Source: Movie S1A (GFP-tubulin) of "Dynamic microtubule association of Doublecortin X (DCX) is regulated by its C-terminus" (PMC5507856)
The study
The authors use fluorescence recovery after photobleaching (FRAP) in living cultured cells to study how DCX associates with microtubules, and test a shortened DCX, microtubule drugs and hyperosmotic stress. COS-1 cells (monkey, fibroblast-like) were chosen because they have no endogenous DCX and a large, well-spread cytoplasm.

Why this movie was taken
It is a control. The cells express GFP-tagged α-tubulin (green) alone, without added DCX and without drug. Single panel, Leica SP5 confocal, 63x objective, 37 °C. In the protocol, ten images are taken before bleaching, a small region containing microtubules is bleached for 1 s at full laser power, then images are taken every 3 s for 60 s. The file has 60 frames, which does not match this schedule exactly, so the time per frame and the bleach frame are unsure. No clock, scale bar or bleach-box label is visible in the first and last frames.

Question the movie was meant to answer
After a small area is bleached, does GFP-α-tubulin fluorescence return there, and if so how fast and how completely?

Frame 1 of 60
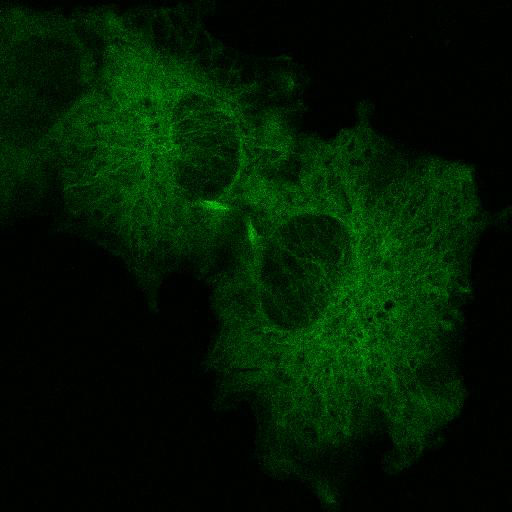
These COS-1 cells maintain tubulin in two exchanging pools: free α/β dimers that diffuse through the cytosol, and microtubules whose plus ends grow by adding GTP-bound dimers and then shrink, releasing them. GFP-α-tubulin labels both, so filaments stand out only modestly from a haze of soluble dimer and unresolved microtubules. Bleaching destroys the fluorophore, ideally leaving the polymer intact, so signal can return only as unbleached tubulin arrives. In other cultured cells, soluble proteins refill a small spot within seconds, whereas tubulin in interphase microtubules recovers over about 200 s on average [cited in PMC3610906]. Without DCX, recovery here gives the baseline.

Both main cells are well spread, with interphase-like arrays: fine microtubules run through the cytoplasm toward the margins, densest beside the nuclei. The nuclei exclude most tubulin, and the faint filaments across them are probably microtubules passing above or below. Small dark holes are probably vesicles or other organelles that displace tubulin. Between the cells, each cell holds one bright tapered bundle beside a dark gap. They could be the two arms of a late midbody, but they lie nearly at right angles, so stable bundles at the cell border are also possible. No clear bleached patch is evident; a short dark slit near one cell's lower edge is already present, so it cannot be assigned to the bleach.

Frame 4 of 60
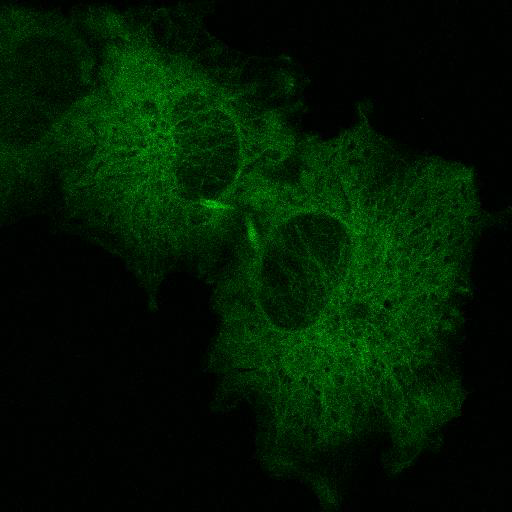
The bleach falls between frames 3 and 4. In one step the lower cell loses more than half of its GFP-tubulin signal in a small rounded patch between the nucleus and a persistent tubulin-free hole, where the cytoplasm had been slightly brighter than its surroundings. An organelle moving in would displace tubulin too, but the soft-edged, sudden loss fits a laser spot better, and two companion movies are bleached at this same frame. The signal that remains is probably dimer that diffused in before the image was taken, plus tubulin that escaped the bleach.

The rest of the array keeps its layout. Across both nuclei the set of visible filaments changes from frame to frame, probably through growth, shrinkage and sliding, though small focus shifts could also swap them. In the lower cell the larger hole stays nearly in place while its smaller neighbours shift and then disappear, as expected of vesicles carried by motors or leaving the focal plane. The two bright bundles between the cells hold their shape and position. The dark slit near the lower edge was there before the bleach and persists.

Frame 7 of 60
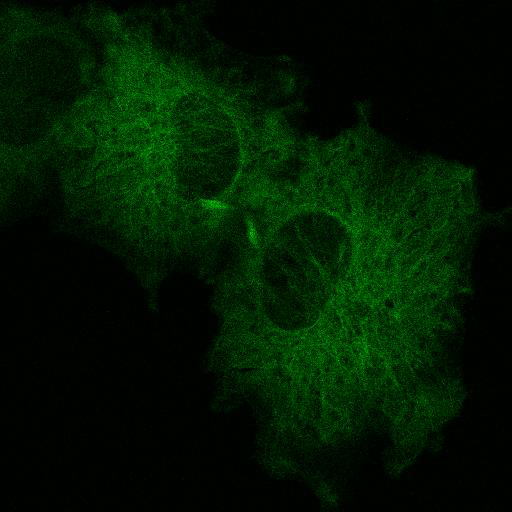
Unbleached tubulin is returning to the bleached patch, but only partly so far. Signal there rises from somewhat under half of its pre-bleach level in frame 4 to about 52% in frame 5, 58% in frame 6 and 60% in frame 7, so a shallow dim spot is still present beside the lower cell's nucleus. The rim fills sooner than the centre, as expected when labelled tubulin enters from outside. The small dark hole next to it stays empty, which sets a bleached, refillable volume apart from an organelle that excludes tubulin.

Free dimers should spread faster than this: in other cells a weakly bound, largely soluble GFP fusion had already blurred out of a bleached box by the first image [PMC3610906]. The deficit that remains is therefore probably held largely by bleached subunits in microtubules, which are replaced only as polymer turns over or moves. The haze hides individual filaments in the spot, so this movie cannot show that directly.

Elsewhere, filaments over the lower nucleus keep changing position or focus, while the bright bundles between the cells and the dark slit hold steady.

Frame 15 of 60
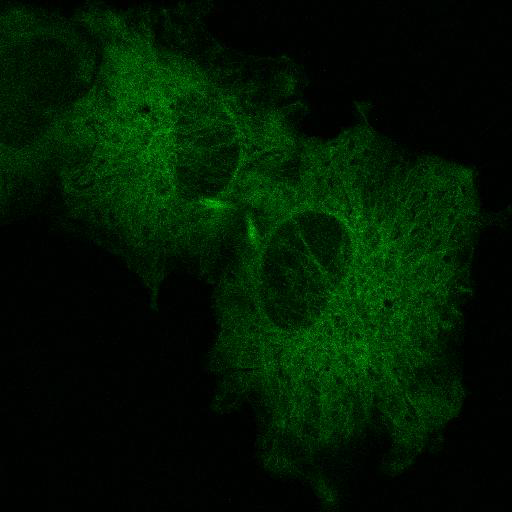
The bleached patch in the lower cell goes on recovering. Its GFP-tubulin signal climbs from about 60% of the pre-bleach level at frame 7 to about 70% by frames 10 to 12 and close to 80% by frame 15. From frame 14 it is as bright as the cytoplasm around it, although this spot was about a fifth brighter than its surroundings before the bleach. A climb spread over many frames is slower than expected for free dimers crossing so small a spot, so exchange of subunits through microtubule growth and shrinkage, or sliding of unbleached microtubules into the spot, probably contributes.

Microtubules keep rearranging. Over the lower nucleus, the several filaments seen earlier give way to one long, nearly straight one, which strengthens while its neighbours fade. Growth, shrinkage or sliding could do this, but the upper nucleus's rim softens, so some focal drift is likely.

In the upper cell, a small sharp hole becomes distinct beside the nucleus by about frame 11 and does not refill. That fits a vesicle entering the plane and excluding tubulin. The bright bundles between the cells persist.

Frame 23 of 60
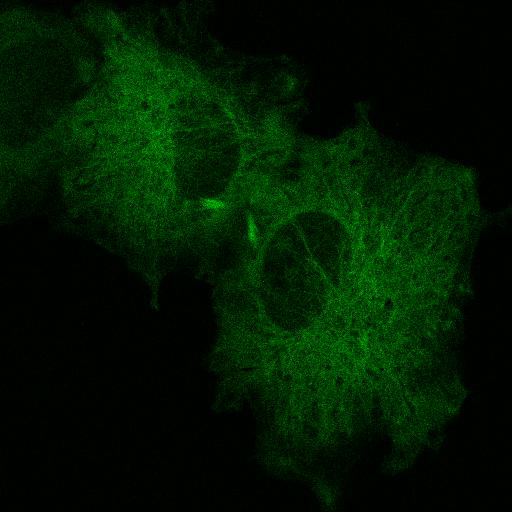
Recovery of the bleached patch slows sharply. Its GFP-tubulin signal stays near 80% of the pre-bleach level from frame 16 to frame 23, level with the cytoplasm around it, so most tubulin that can exchange quickly has done so. The remaining shortfall could be bleached subunits still locked in longer-lived microtubules, or simply the array shifting under the spot.

The rest of the array is near steady state, with microtubules remodelled locally and no new dim zone. The long filament over the lower nucleus persists in every view and keeps its course, reaching the nuclear margin, while fainter neighbours come and go. It could be a long-lived microtubule or a small bundle, since a single growing and shrinking end would leave the rest of the lattice in place. Its lasting visibility also argues against large focal drift here.

The vesicle-like hole in the lower cell stays put but becomes slightly elongated by frame 23, and in the upper cell a second small hole is now clear between the first and the nucleus, probably organelles moving or changing plane. The bright bundles and the dark slit persist.

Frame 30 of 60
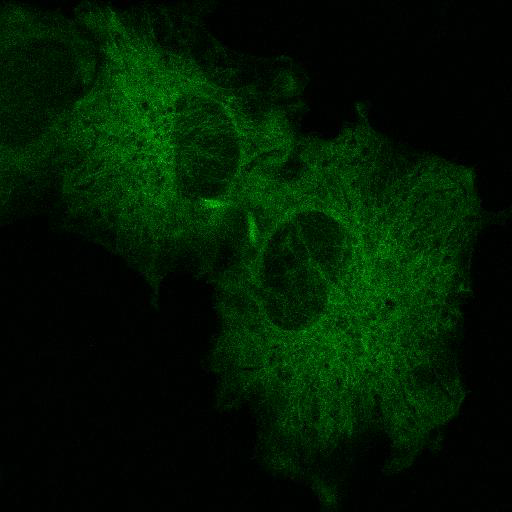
The microtubule network keeps its layout, and no new bleach-like zone opens. The bleached patch shows little further change: its GFP-tubulin signal remains a little above 80% of the pre-bleach level and level with the surrounding cytoplasm, so the fast part of exchange is over.

The long filament over the lower nucleus still follows the same course at frame 30, but it becomes thinner and fainter from about frame 25, its upper half more than its lower, while faint, patchy tubulin signal appears beside it. No end is seen retreating, which fits a small focus shift, or loss of one microtubule from a bundle, better than shrinkage from one end. The lower nucleus's slightly wider outline also favours focus.

In the upper cell, several small tubulin-free holes now cluster beside the nucleus, probably vesicles gathering there or entering the plane. The lower cell's larger hole becomes rounder again without refilling, as expected of an organelle. The bright bundles between the cells persist.

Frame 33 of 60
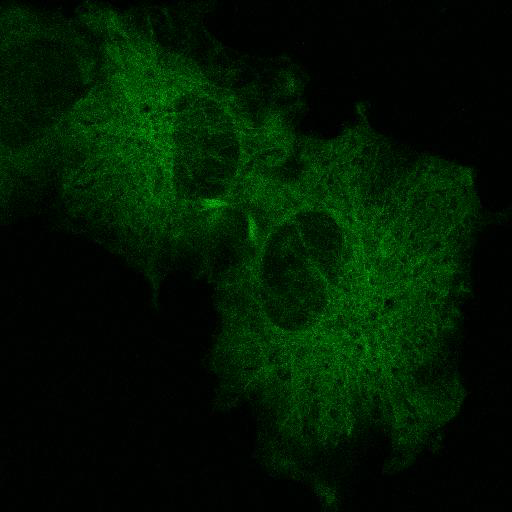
The tubulin array keeps its overall layout, with no localized loss that would mark a fresh bleach. The bleached patch stays level with its surroundings, so exchange there is now too slow to follow over a few frames. By frame 33, GFP-tubulin is about 5% dimmer across all the cells than at frame 30, too broadly for a bleached spot and more likely a small focal or illumination change.

Several small tubulin-free holes now stand out beside and below the lower cell's nucleus, near the persistent hole. They are probably vesicles or other organelles, entering the plane or moving through it. Curved filaments cross the upper nucleus clearly in frame 33, in a different arrangement from frame 30, so microtubules over that nucleus have been remodelled or replaced by others at a new depth.

The long filament over the lower nucleus keeps its course but stays faint, especially along its upper half, and meets the nuclear margin at a shallow notch. It may therefore lie in a fold of the nuclear surface. The bright bundles between the cells persist; the diffuse tubulin signal beside the upper one has been there since the start.

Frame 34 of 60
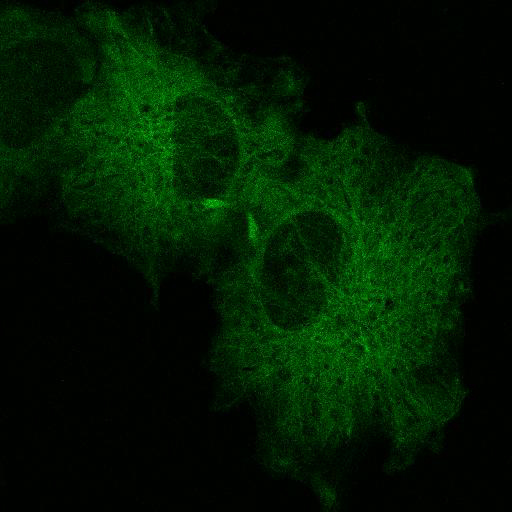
The microtubule array stays in place through this single step. No patch is selectively lost, so there is still no second bleach, and the earlier bleached patch shows no change.

The main difference is that GFP-tubulin brightens by about 6% across all the cells at once, reversing the dimming of frame 33. Tubulin synthesis or assembly could not do that everywhere in one frame, so a focal or illumination change is the likely cause, and fine microtubules become easier to follow because of it. The small tubulin-free holes near the persistent one remain, about as numerous as before, which fits organelles sitting in the cytoplasm for longer than one frame.

Both bright bundles between the cells keep their shape and place. The long filament over the lower nucleus keeps its course to the notch in the nuclear margin, which supports a microtubule or small bundle that is still intact although dimmer than before.

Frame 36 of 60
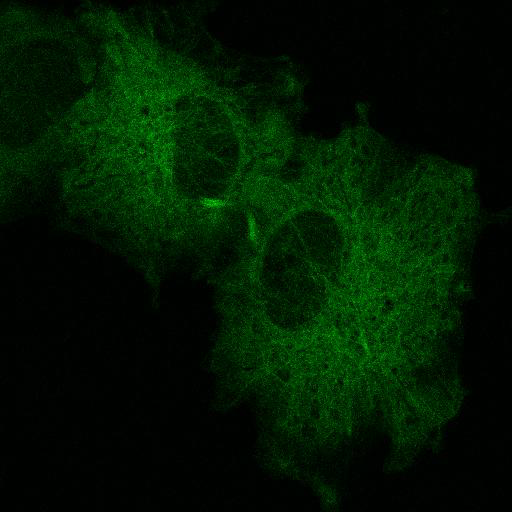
The microtubule array stays close to steady state. No patch is selectively lost, and the bleached patch remains level with the cytoplasm around it, so there is no second bleach or new recovery.

The cells dim together by about 5% from frame 34 to frame 36, and both bright bundles between them look slimmer mainly for that reason; their contrast with the nearby cytoplasm and their length hold. A focal or illumination change is therefore a better explanation than disassembly. Small tubulin-free holes remain scattered below and beside the lower nucleus, probably organelles.

The long filament over the lower nucleus keeps its course but goes on fading. A short bright streak below that nucleus is at its clearest in frames 35 and 36, probably a small microtubule bundle lying in the plane. The dark slit near the lower cell's margin is still present at frame 36, so free dimers have not filled it as they helped fill the bleached patch; it is probably a gap or an organelle that excludes tubulin.

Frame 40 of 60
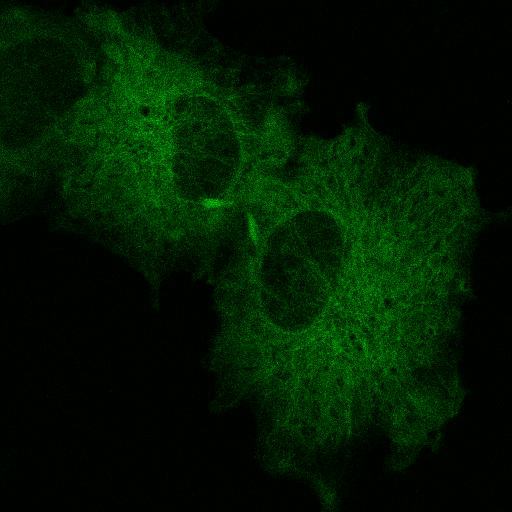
The tubulin system stays near steady state. No patch is selectively lost, and the bleached patch remains level with its surroundings, at a little under 90% of its pre-bleach signal, so any continuing exchange there is slow.

The clearest local change is in the short streak below the lower nucleus, probably a small microtubule bundle, which fades unevenly and is only a trace by frame 40. It could be losing microtubules or tilting out of the plane. The plane is the likelier cause, because by frame 40 the lower nucleus has a cleaner rim, the persistent hole beside it looks smaller, and small organelle-like holes stand out next to the streak.

The long filament over that nucleus keeps its course, with its upper half again fainter in frame 40. Different filaments now cross the upper nucleus, by remodelling or a change in depth. Both bright bundles hold position and look fuller again, in step with a rise of about 4% in signal across the cells, so their slimmer look at frame 36 was not disassembly.

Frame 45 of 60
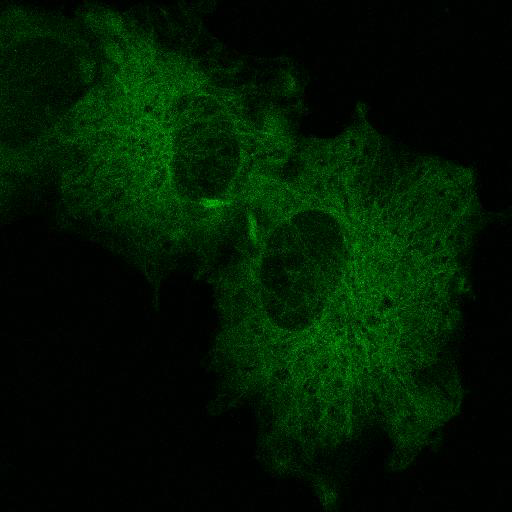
No patch is selectively lost, and the bleached patch stays level with its surroundings, so there is still no second recovery to measure.

The main change is over the lower nucleus. The long filament that kept its course for many frames is faint but traceable in frames 42 and 43, barely visible in frame 44 and essentially gone by frame 45. This ends a gradual fade that began near frame 25, along its whole length and without an obvious retreating end. The notch where it met the nuclear margin flattens over the same frames, so a fold holding the filament may have opened or left the plane. Depolymerization or sideways sliding cannot be excluded.

Around frames 42 to 44 small tubulin-free holes are at their most numerous below that nucleus, probably organelles at this depth. In the upper cell, tubulin haze and fine filaments spread across the top of the nucleus, blurring its rim, and the sharp hole beside it pales from frame 42, as an organelle leaving the plane would.

Both bright bundles between the cells hold position, though the lower one is by now clearly dimmer against its surroundings than at the start.

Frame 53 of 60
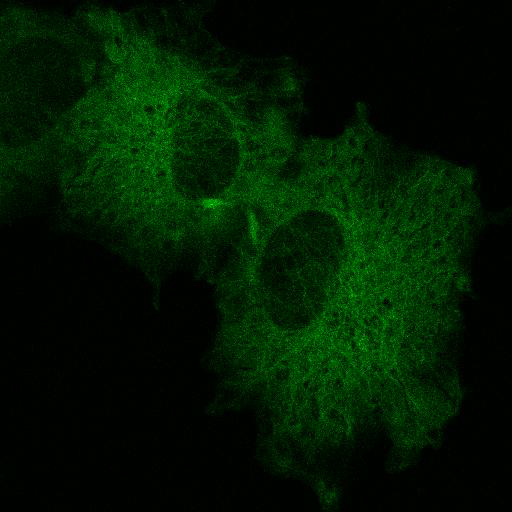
No patch is selectively lost, and the bleached patch stays level with its surroundings, near 90% of its pre-bleach signal. That leaves at most a small slowly exchanging fraction, no larger than the local variation of the array.

The microtubules seen across the lower nucleus keep being exchanged. Few are distinct at first, several thin ones cross it obliquely by frames 48 and 49, and a different, finer mesh is visible by frame 53. Growth, shrinkage and sliding probably contribute, since microtubules there lie above or below the nucleus, but whole filaments appearing between frames without a visible advancing tip also fit small depth changes. This supports the earlier view that the long filament's disappearance need not mean depolymerization.

In the upper cell, small tubulin-free holes beside the nucleus become sharp again by frame 53, consistent with organelles re-entering the plane. The lower cell's persistent hole remains unfilled, unlike the bleached patch. Both bright bundles between the cells hold position, but the lower one loses further contrast while the cells as a whole do not dim, so it is slowly losing labelled microtubules from the plane, by tilting, drift or real loss of polymer.

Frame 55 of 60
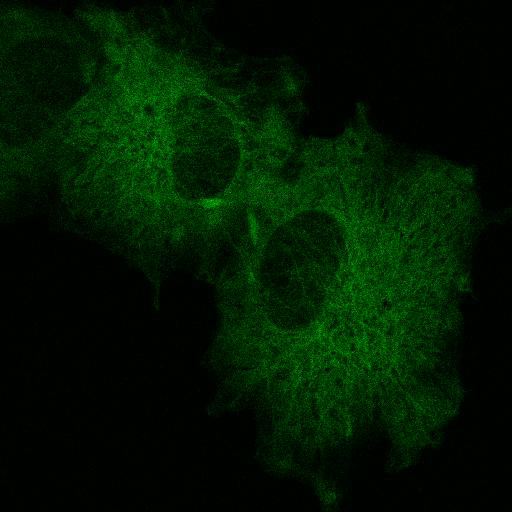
No patch is selectively lost, so there is still no second recovery to measure, and the bleached patch remains level with its surroundings.

The visible changes are small and fall in both cells, which fits another slight shift in depth better than remodelling. In the upper cell the sharp tubulin-free holes beside the nucleus pale through frame 54, leaving one blurred hole and a cluster of finer ones nearer the nucleus, probably organelles lying at a different level. Filaments still cross the upper nucleus, in a changed pattern, and its rim looks cleaner. In the lower cell, the persistent hole becomes smaller and less distinct, and a diagonal filament near the outer margin fades along its length without a visible retreating end. Fine filaments still cross the lower nucleus, so microtubules remain there.

Both bright bundles between the cells hold position and length, consistent with stable bundled microtubules.

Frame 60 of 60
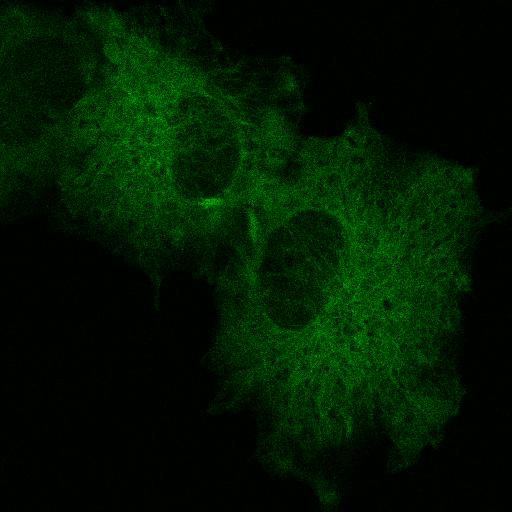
The bleached patch in the lower cell ends at about 90% of its pre-bleach GFP-tubulin signal and level with the cytoplasm around it. Over the whole movie, half of the recovery took roughly six to nine frames after the bleach, and the rest came slowly. That is slower than free dimers should need to cross so small a spot, so part of the return probably reflects microtubules exchanging subunits or moving. The last 10% lies within the local variation of the array, so it cannot be called a permanently bound fraction.

Microtubules crossing the lower nucleus remain visible through frame 58, then become sparser and fainter by frame 60, while haze and fine filaments blur the upper nucleus's rim. The sharp tubulin-free hole beside the upper nucleus disappears, whereas the lower cell's persistent hole, blurred in frames 56 to 59, is clear again at frame 60. The dark slit near that cell's lower edge is nearly gone. These opposite changes fit depth shifts or organelle movement better than widespread depolymerization, though local remodelling probably continues.

Both bright bundles persist but are weaker than at the start, one narrower and the other fainter, while whole-cell signal fell by only about 6%.

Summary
COS-1 cells keep tubulin as freely diffusing dimers and as dynamic microtubules, and GFP-α-tubulin reports both. Through all 60 frames (about 3 min if frames are 3 s apart, which is unsure), the two main cells keep well-spread, interphase-like arrays and nearly fixed margins. A strong haze of dimer and unresolved microtubules hides single filaments, which show best across the nuclei.

Between frames 3 and 4 a small spot beside the lower cell's nucleus is bleached and loses more than half of its signal. It is at about 60% of the pre-bleach level by frame 7, close to 80% by frame 15 and about 90% by the end. Over that nucleus, one long filament stands out from about frame 7, fades gradually from frame 25 and is gone by frame 45. Growth, shrinkage and sliding probably contribute to such changes, but small shifts in depth explain many of them. Two bright bundles between the cells persist, though weaker by frame 60.

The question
GFP-tubulin does return to the bleached area, and nearly completely. Corrected for the rest of the cell, half of the recovery takes six to nine frames, or roughly 20 to 25 s if frames are 3 s apart. Signal levels off at about 85 to 90% of the pre-bleach value, equal to the surrounding cytoplasm. The missing 10 to 15% is no larger than the drift seen at unbleached spots, so it does not prove an immobile fraction.

This is slower than diffusion of free dimers should be in a spot this small, yet faster than the average of about 200 s published for tubulin in interphase microtubules [cited in PMC3610906]. It is probably a mixture of diffusing dimers, dynamic microtubules and microtubules moving through the spot, which one movie cannot separate. In a companion movie of GFP-tubulin alone, a spot returned only to about two thirds over 49 frames, so spots differ. In the companion movie with added DCX, a bleached bundle reached a similar level more slowly, as expected if DCX-bundled microtubules exchange less. The true frame interval and more cells are needed.

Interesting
1. Two bright tapered tubulin bundles persist between the cells but weaken: the upper narrows by about a third and the lower loses about 30% of its contrast, while the whole-cell signal falls by only about 6%. They could be midbody arms of sisters finishing cytokinesis, or stable bundles at the cell border leaving the plane; they lie nearly at right angles, so confidence in a midbody is low. Staining for MKLP1, Aurora B and acetylated tubulin, or a z-stack, would test this.

2. A long filament crosses the lower nucleus on one course for many frames, meets the nuclear margin at a notch, then fades along its length without an obvious retreating end as the notch flattens. It could be a long-lived microtubule or small bundle lying in a nuclear fold that left the focal plane; confidence in that is moderate to low. Fast z-stacks with labelled EB1 and a lamin marker would separate depth change from depolymerization.

3. One tubulin-free hole beside the bleached spot stays nearly in place and never refills, while the spot itself does and smaller holes come and go. It is probably a membrane-bound organelle held in position, perhaps a vacuole or lipid droplet; confidence is moderate that it is an organelle and low for its type. Lysosome, endosome and lipid dyes, with nocodazole to test microtubule dependence, would help.

